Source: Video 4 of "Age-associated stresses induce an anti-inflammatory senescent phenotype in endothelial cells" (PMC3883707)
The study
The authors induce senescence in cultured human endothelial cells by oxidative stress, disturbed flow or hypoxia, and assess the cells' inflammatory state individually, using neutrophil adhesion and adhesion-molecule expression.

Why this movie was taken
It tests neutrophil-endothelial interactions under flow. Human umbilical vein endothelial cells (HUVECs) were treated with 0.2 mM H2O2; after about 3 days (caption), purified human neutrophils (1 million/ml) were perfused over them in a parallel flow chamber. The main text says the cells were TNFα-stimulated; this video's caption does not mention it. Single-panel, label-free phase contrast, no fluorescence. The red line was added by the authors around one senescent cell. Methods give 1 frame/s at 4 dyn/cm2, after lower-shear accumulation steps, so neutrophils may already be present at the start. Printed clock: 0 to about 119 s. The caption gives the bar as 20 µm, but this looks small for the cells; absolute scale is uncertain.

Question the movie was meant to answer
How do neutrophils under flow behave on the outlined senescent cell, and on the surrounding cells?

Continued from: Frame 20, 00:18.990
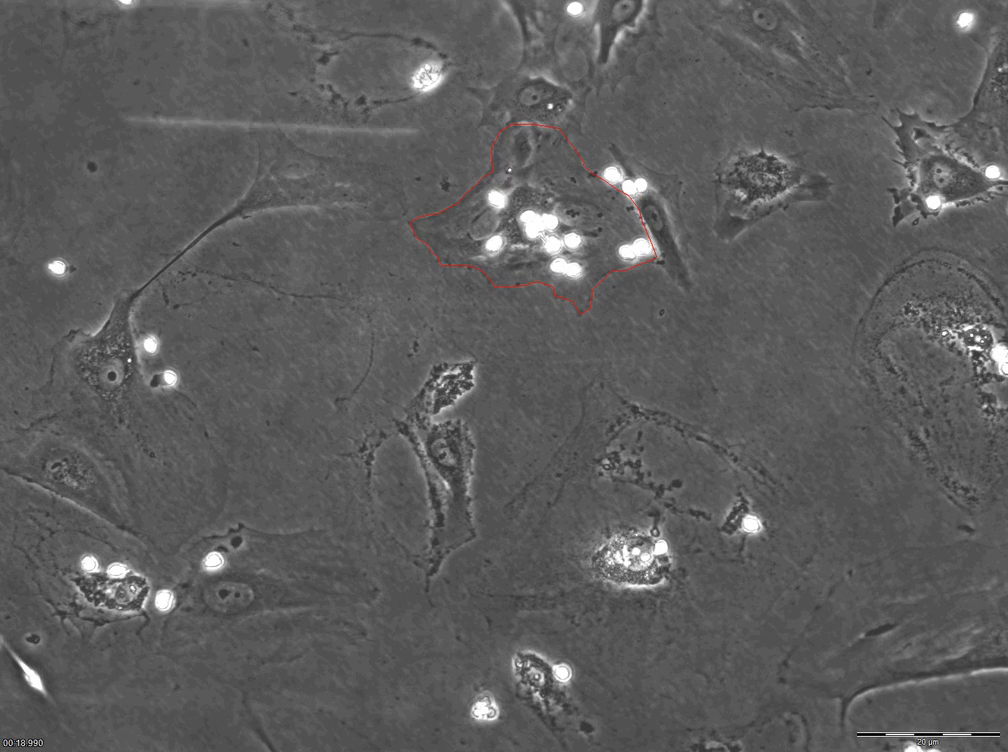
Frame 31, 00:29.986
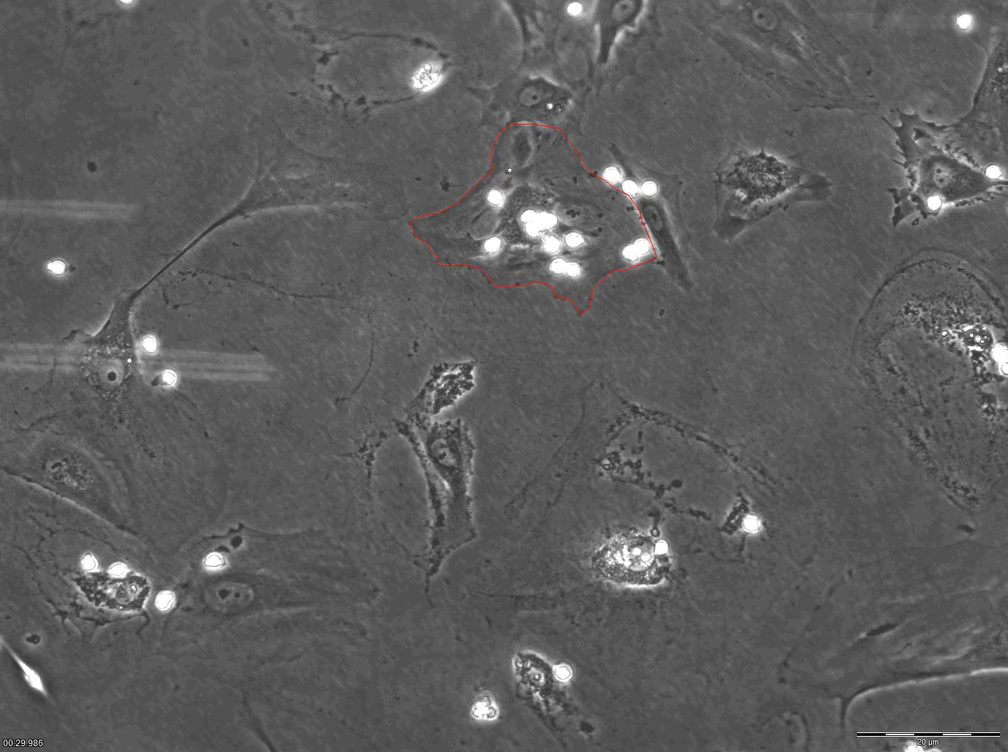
The neutrophil displaced at the senescent cell's upper flank has stayed for eleven seconds, so it is still bound, though not firmly arrested. It has slid about half its width farther onto the slender neighbour, roughly 0.4 µm/s, while the other two of its group stayed put. This pace fits very slow rolling on short-lived bonds, or crawling. Having crossed the cell's margin, it is now probably held by the slender neighbour rather than by the senescent cell.

The creeping neutrophil at the lower flank has moved only about another third of its width and now presses against, or partly overlaps, its edge neighbour. Its slowing suggests that contact helps hold it. Both movers head the same way, which strengthens the inferred flow direction.

The central crowd shows only small shifts and no clear loss or gain. Elsewhere, passers include broad, multi-lined streaks over the drawn-out cell; such defocus suggests they travel well above selectin reach, and neither of its two attached neutrophils is dislodged. The phase-dark patch beside one of these shrinks toward it, as a flattened lamella being withdrawn would.

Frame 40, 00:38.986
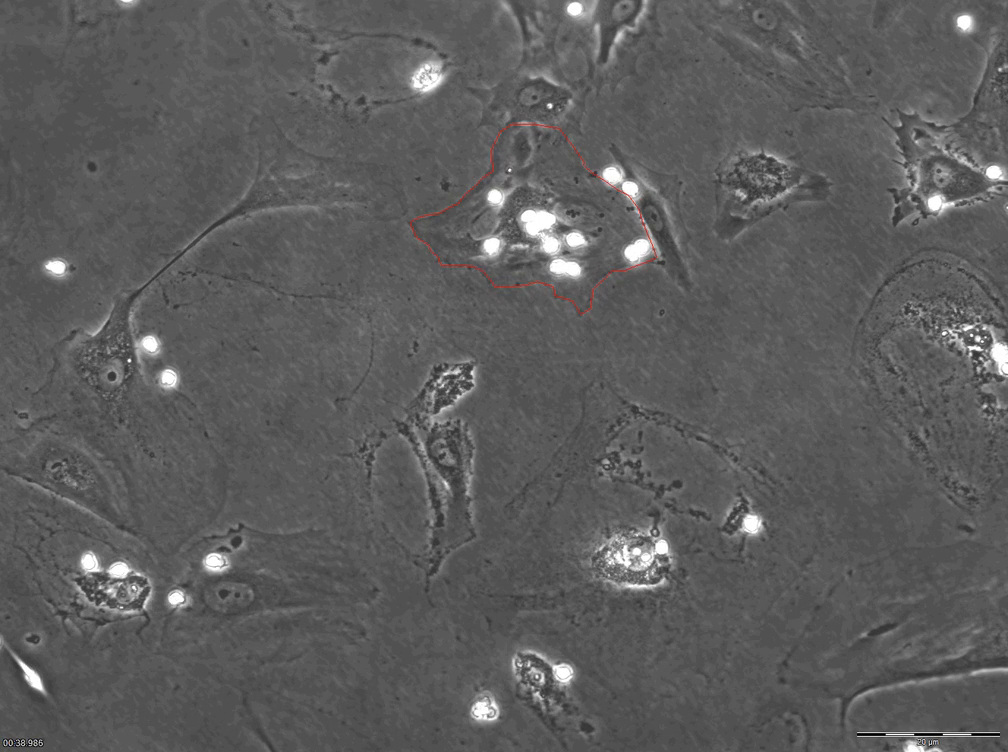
The neutrophil displaced from the senescent cell's upper flank has lost its hold, the first clear loss from the neutrophils gathered on or against this cell. It stayed on the slender neighbour until about 32 s, jumped more than two widths downstream, clear of the cells behind it, within the next second, and was gone by about 34 s. That step, roughly 20 µm/s, fits brief selectin rolling or tumbling on its last bonds before release. Having stayed about 13 s there without arresting, it probably never formed enough β2-integrin bonds, though weaker adhesion on the neighbour could also explain its loss. The departure supports the inferred flow direction.

The remaining pair and central crowd stay firmly attached, and the former creeper remains stalled against its edge neighbour.

Adhesion also yields elsewhere: beside the granular, probably dying cell, a neutrophil held until about 37 s, then shifted over half a width downstream and now looks smaller. It may have rolled or settled lower, or a stacked partner may have left. By now the neutrophil beside the drawn-out cell has lost its phase-dark patch. A passer crosses directly over the senescent cell's crowd at about 37 s, defocused and probably high, and neither it nor any other visibly attaches.

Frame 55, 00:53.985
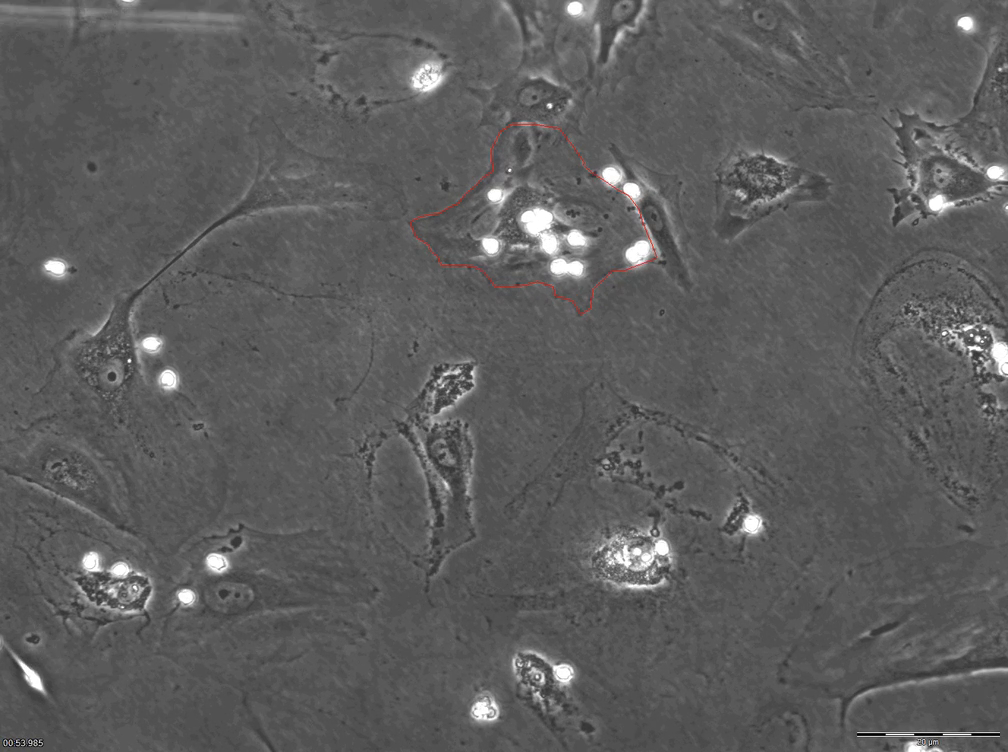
The senescent cell keeps its whole crowd for another 15 s without gaining a neutrophil. One passer crosses its lower margin at about 47 s and another reaches its upstream tip at about 52 s, yet no new cell is attached. Two touching neutrophils at the crowd's lower edge begin to separate in the last second or two, a possible early sign that the downstream one is losing its hold.

Elsewhere, the neutrophil that slipped beside the granular, probably dying cell slides about half its width farther by 45 s, then slows and stays bound. Its bright outline also grows again, so a change of shape or height explains its earlier shrinking better than the loss of a stacked partner. This is slow rolling or crawling that ends in firmer adhesion, on a surrounding cell.

A small phase-dark body, clearly not a typical bright neutrophil, travels past the drawn-out cell, speeding up from about 5 to 10 µm/s before slowing a little. It is far slower than the streaking cells, so it probably rolls or tumbles along the surface; it may be a contaminating red cell, a platelet clump or a cell fragment. Its path shows the flow direction directly, supporting the earlier inference.

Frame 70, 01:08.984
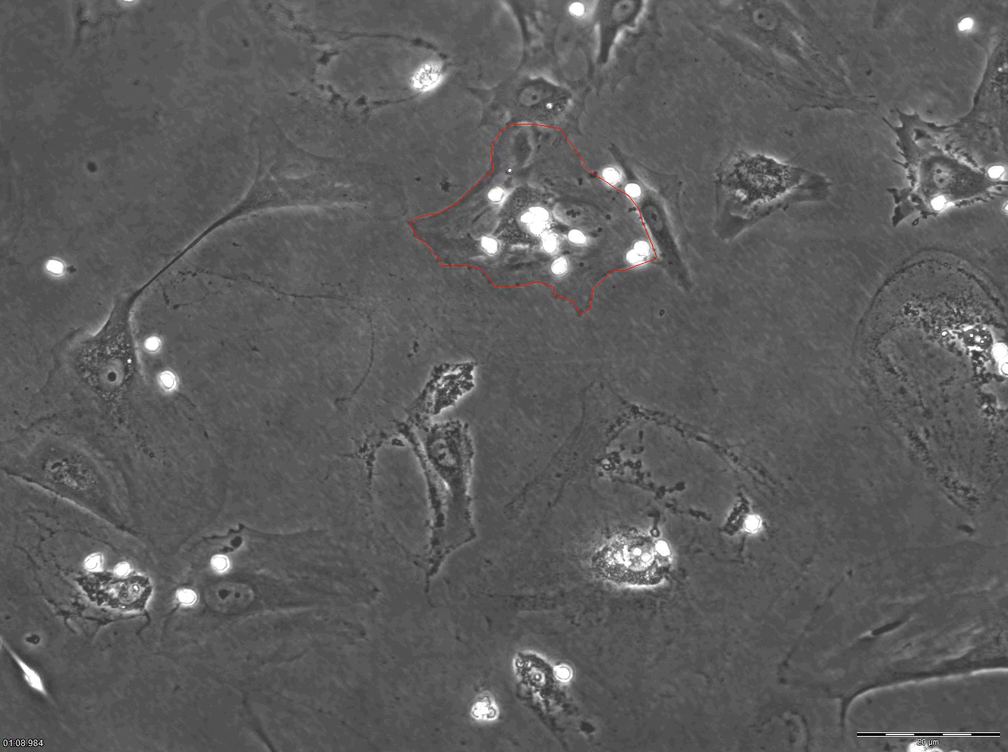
The senescent cell loses a neutrophil from its crowd for the first time in this movie. The downstream member of the loosely touching pair at the crowd's lower edge slid nearly two widths downstream between 54 and 57 s, averaging about 5 µm/s. A second later it was several widths farther on, beyond the slender neighbour, and by 59 s it was gone. It was still sharp rather than streaked at 58 s, so it was probably rolling or briefly tethered there before being swept away. The slight separation just before was the start of this detachment. Slide-then-release fits sparse or weakening bonds, perhaps without enough active β2 integrin; losing its partner's contact or shelter from flow may also have contributed.

The upstream partner and the rest of the crowd stay, so firm adhesion still dominates, but retention on this cell is not complete. On the surrounding cells no neutrophil visibly detaches, though one on the broad lower cell may have crept about a quarter of its width downstream. The granular, probably dying endothelial cell is itself giving way slightly: over the past minute it has shifted downstream by about a quarter of a neutrophil width, carrying its two neutrophils, while the next cell's nucleus stays put.

Two passers test the senescent cell late on, one reaching its lower flank at about 68 s and a more defocused one passing over the crowd at about 69 s, and neither visibly attaches.

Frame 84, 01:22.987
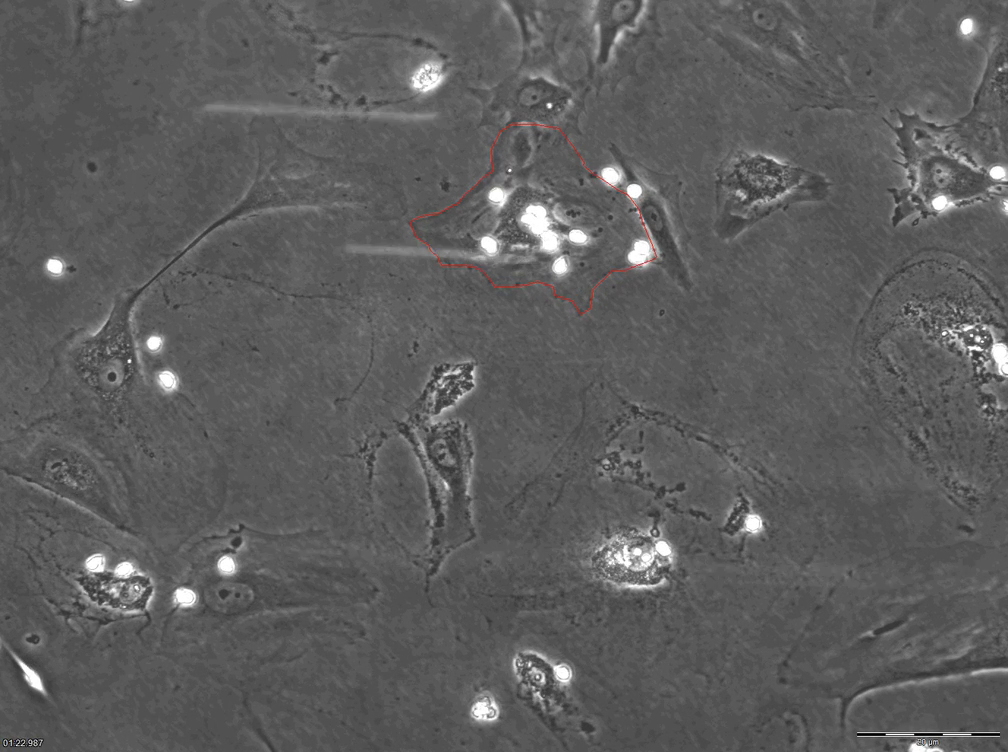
The senescent cell keeps its whole crowd for another 14 s, while a surrounding area loses a neutrophil. A lone neutrophil between two slender endothelial cells, to the side of the outlined cell's narrow end, held until about 75 s. It slid a little over one width downstream by 78 s (roughly 4 µm/s), then sped up to more than 10 µm/s, crossing the next slender cell by 80 s, and was gone by 81 s. This slide, acceleration and release resembles the earlier losses and probably reflects failing bonds under shear, so weak retention occurs on and off the senescent cell.

The neutrophil on the broad lower cell creeps about half its width downstream (about 0.3 µm/s). This supports the earlier tentative movement and fits integrin-dependent crawling or slow drag.

Passers test the senescent cell repeatedly: one crosses its narrow end, one reaches its upstream tip and another skirts its lower tip, all without capture. The latest crosses beside an attached neutrophil toward the crowd's lower edge; its fate is still unknown.

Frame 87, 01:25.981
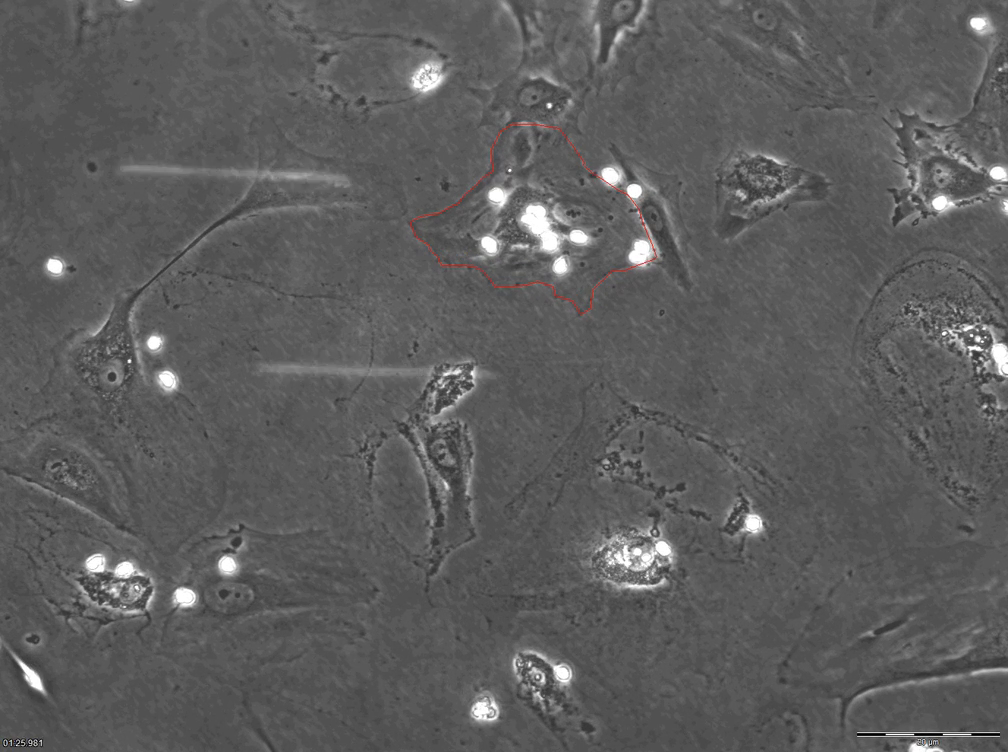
The passer heading for the senescent cell's crowd was not caught: a second later no neutrophil had been added, beside the attached cell it crossed or anywhere else on the outlined cell. That is another failed capture over a surface already holding neutrophils, consistent with contact too brief, or a path too high, for selectin bonds to form. The crowd itself stays firmly arrested.

Adhesion yields instead on a surrounding area. A lone neutrophil above the spiky endothelial cell slides downstream by about two-thirds of its width in 3 s, with the largest step between about 84 and 85 s. At roughly 2 µm/s it is faster than typical crawling, so slow rolling or drag over failing bonds is likelier. The pace resembles the slides that preceded earlier losses, but this cell is still attached.

Two new passers streak by, one approaching the senescent cell over its upstream neighbour, the other crossing the granular cell below; their fates are not yet visible.

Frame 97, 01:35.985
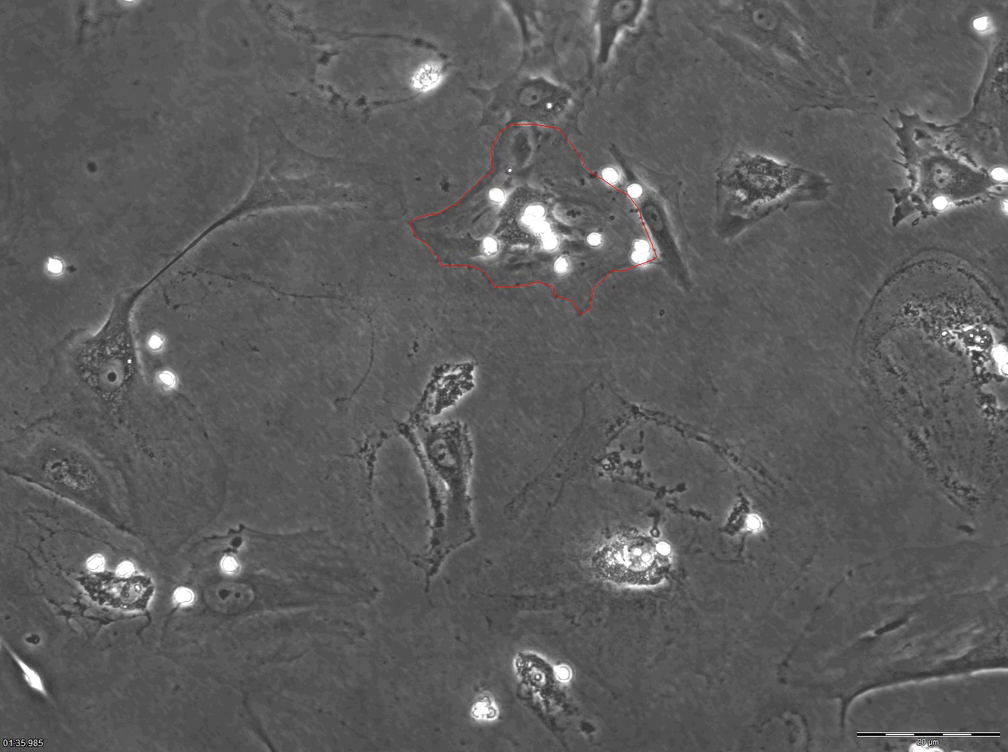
A neutrophil on the downstream side of the senescent cell's crowd is losing its firm hold. It crept at about 0.5 µm/s at first, then steadily faster, reaching roughly 2 µm/s in the last second, for about one width in all. It is still on the outlined cell. Gradual acceleration, without a sudden step, suggests that load-bearing bonds are failing one after another faster than new ones form, so the neutrophil is being dragged or rolling very slowly. Whether it re-arrests or is swept off is not yet known. The rest of the crowd stays firmly attached.

The lone neutrophil above the spiky cell instead almost stopped, creeping only about a sixth of its width in ten seconds (roughly 0.1 µm/s), so a fast slide does not always end in prompt release.

Neither passer seen at 86 s attached, including the one heading for the senescent cell. Later ones pass just below its lower tip or, at about 92 s, directly over its crowd as a broad, defocused streak, also without capture.

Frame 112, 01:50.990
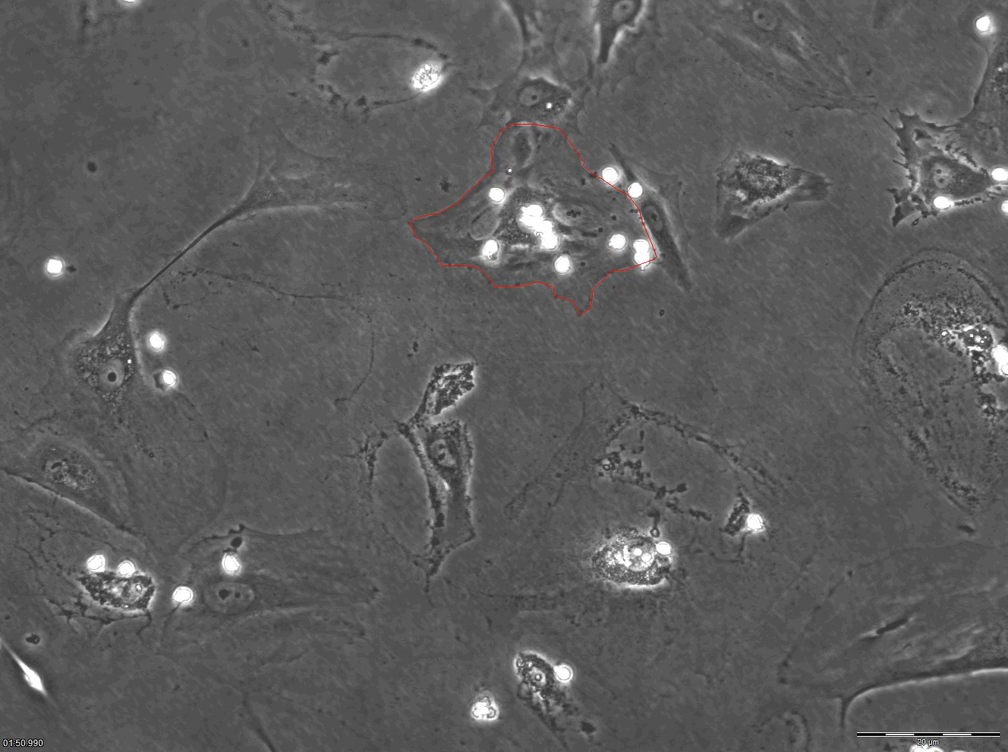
The slipping neutrophil on the senescent cell has been caught again. It jumped about one width downstream between 97 and 98 s (roughly 10 µm/s), then stopped and has barely moved for 13 s. Other work links sudden forward microjumps of rolling neutrophils to the breaking of a single load-bearing tether (PMC4928115), which could fit this step, though no tether is visible. The losses from this cell's crowd and edge slid and then let go, so this is the first clear re-arrest on its surface after a fast slip. It stopped about half a width short of the edge cluster, so contact with other neutrophils cannot explain the stop. New bonds with the senescent cell probably took the load, perhaps β2 integrins binding a patch richer in ICAM-1.

No neutrophil is visibly lost or gained, on this cell or its neighbours. The one above the spiky cell creeps only about a fifth of its width, so its slowing has lasted. From about 102 s a phase-dark patch re-forms beside the neutrophil by the drawn-out cell, and a dark notch appears in the crowd's upstream neutrophil. Both could be early spreading or probing, though this is tentative. Passers reach the senescent cell's lower margin at about 97 and 107 s, and a fainter one crosses its upper part at about 109 s, all without capture.

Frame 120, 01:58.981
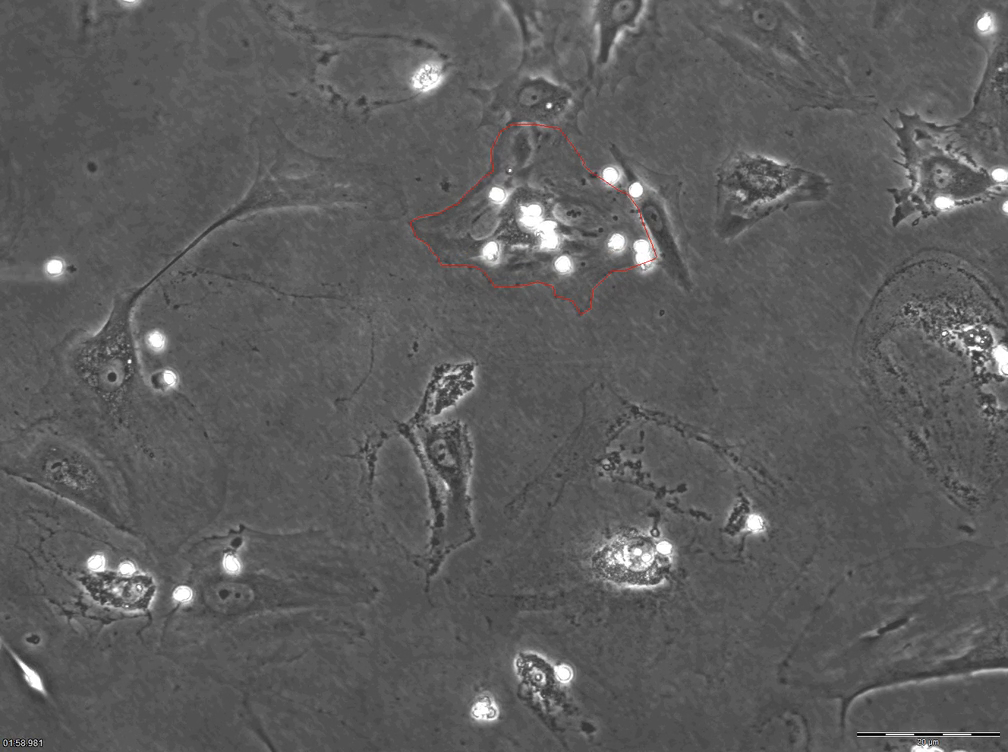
The senescent cell ends the movie with its crowd firmly held: no neutrophil is lost or gained over the last eight seconds, there or on the surrounding cells. The neutrophil that had slipped and re-arrested still holds, now about 21 s after stopping, so its new bonds carry the load well and the arrest was not just a pause before release.

Passers cross the senescent cell's lower tip at about 112 s and its upper flank a second later without being caught. In the last frame, a faint streak reaches the lone neutrophil far upstream; the small dark body just downstream of that neutrophil has been there throughout, so it is attached material or part of the neutrophil, not something passing. The dark patch beside the neutrophil by the drawn-out cell has enlarged, supporting active spreading, but no neutrophil is seen passing beneath the endothelium. The granular, probably dying cell has now been shifted nearly half a neutrophil width downstream since the start, its two neutrophils moving with it.

Over two minutes, the senescent cell stands out for how many neutrophils it retains, probably captured at lower shear. It shows no clear lasting capture, and occasional slipping and loss occur on and off it. Higher adhesion-molecule display is plausible but not shown here.

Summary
Inflamed endothelium catches passing neutrophils with selectins, then holds them through β2 integrins bound to ligands such as ICAM-1. None of these molecules is visible here, so neutrophil behaviour is the only readout. By 0 s the outlined senescent cell already held about 14 neutrophils, including those at its edge, probably collected at lower shear. Unattached neutrophils streaked past throughout, and none clearly made a lasting attachment.

Most bound neutrophils resisted the flow for two minutes, but some bonds yielded. One crept about a width toward an edge neighbour and stalled (about 12-30 s). One of three overlapping neutrophils at the upper flank was displaced onto the slender neighbour by 19 s and was gone by about 34 s. The crowd lost one neutrophil at 54-59 s, and a surrounding area lost another at about 75-81 s. Another slipped on the senescent cell from about 86 s, re-arrested at 98 s and held to the end, leaving about 12. Most endothelial cells did not visibly change, but one granular, probably dying cell was slowly shifted downstream.

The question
Partly answered. The senescent cell covers about 4% of the field but carries about two-fifths of the bound neutrophils, mostly firmly arrested, while surrounding cells carry none or a few. Retention is not complete: slipping, losses and a re-arrest occur on it or at its edge. Neutrophils elsewhere hold, slide or detach in similar ways, so the visible difference is number, not clearly bond strength. Capture is tested by repeated crossings, several over the crowd, without one lasting attachment; many crossers were defocused and perhaps too high to bind. Much of the surrounding surface looks bare, and the movie starts after accumulation. One cell, without a control or molecular label, cannot show that senescence causes the extra adhesion. The link is not uniform: in two companion movies (files s003 and s006; conditions not given here) the outlined cell holds neutrophils about seven-fold and about two-fold less densely than its surroundings. In another senescence model, inflamed progerin-expressing endothelium in mice, neutrophils adhered more and longer, with raised CXCL1 and unchanged ICAM-1 (PMC11387759), so chemokine display is an alternative to more ICAM-1.

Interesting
1. Some neutrophils move across or against the flow, which drag cannot explain. One at the crowd's upstream side shifts about half a width upstream by 83 s, and one that had slid beside the granular cell moves about a third of a width back upstream after 70 s, far beyond image drift. A phase-dark patch beside another withdraws by about 40 s and re-forms after 102 s. This suggests active crawling and spreading, with moderate confidence. Test: track centroids, blocking Mac-1 or actin.

2. Slides end differently: three led to loss (about 34, 59 and 81 s), while others slowed or stopped (about 45 s beside the granular cell, 87 s above the spiky cell, 98 s on the senescent cell). Adhesion ligands may be patchy, or neutrophil integrin activation may vary. The events are clear, the cause is not. Test: live ICAM-1 and E-selectin labelling with integrin-activation reporters.

3. Neutrophils cluster over the outlined area's thick, granular centre, which seems to contain more than one nucleus-like oval. The cell could be multinucleate, or the outline could include overlapping cells, which would change the per-cell count. Clustering is clear; extra nuclei are tentative. Test: nuclear, junctional and senescence-associated β-galactosidase staining, counting neutrophils per area.

4. The granular cell carrying two neutrophils moves about half a neutrophil width downstream at a steady pace while the adjacent nucleus stays fixed. Shear is probably dragging a poorly anchored endothelial cell, so part of its neutrophils' movement belongs to their substrate. The motion is clear; the cause is inferred. Test: stop the flow, and label focal adhesions.

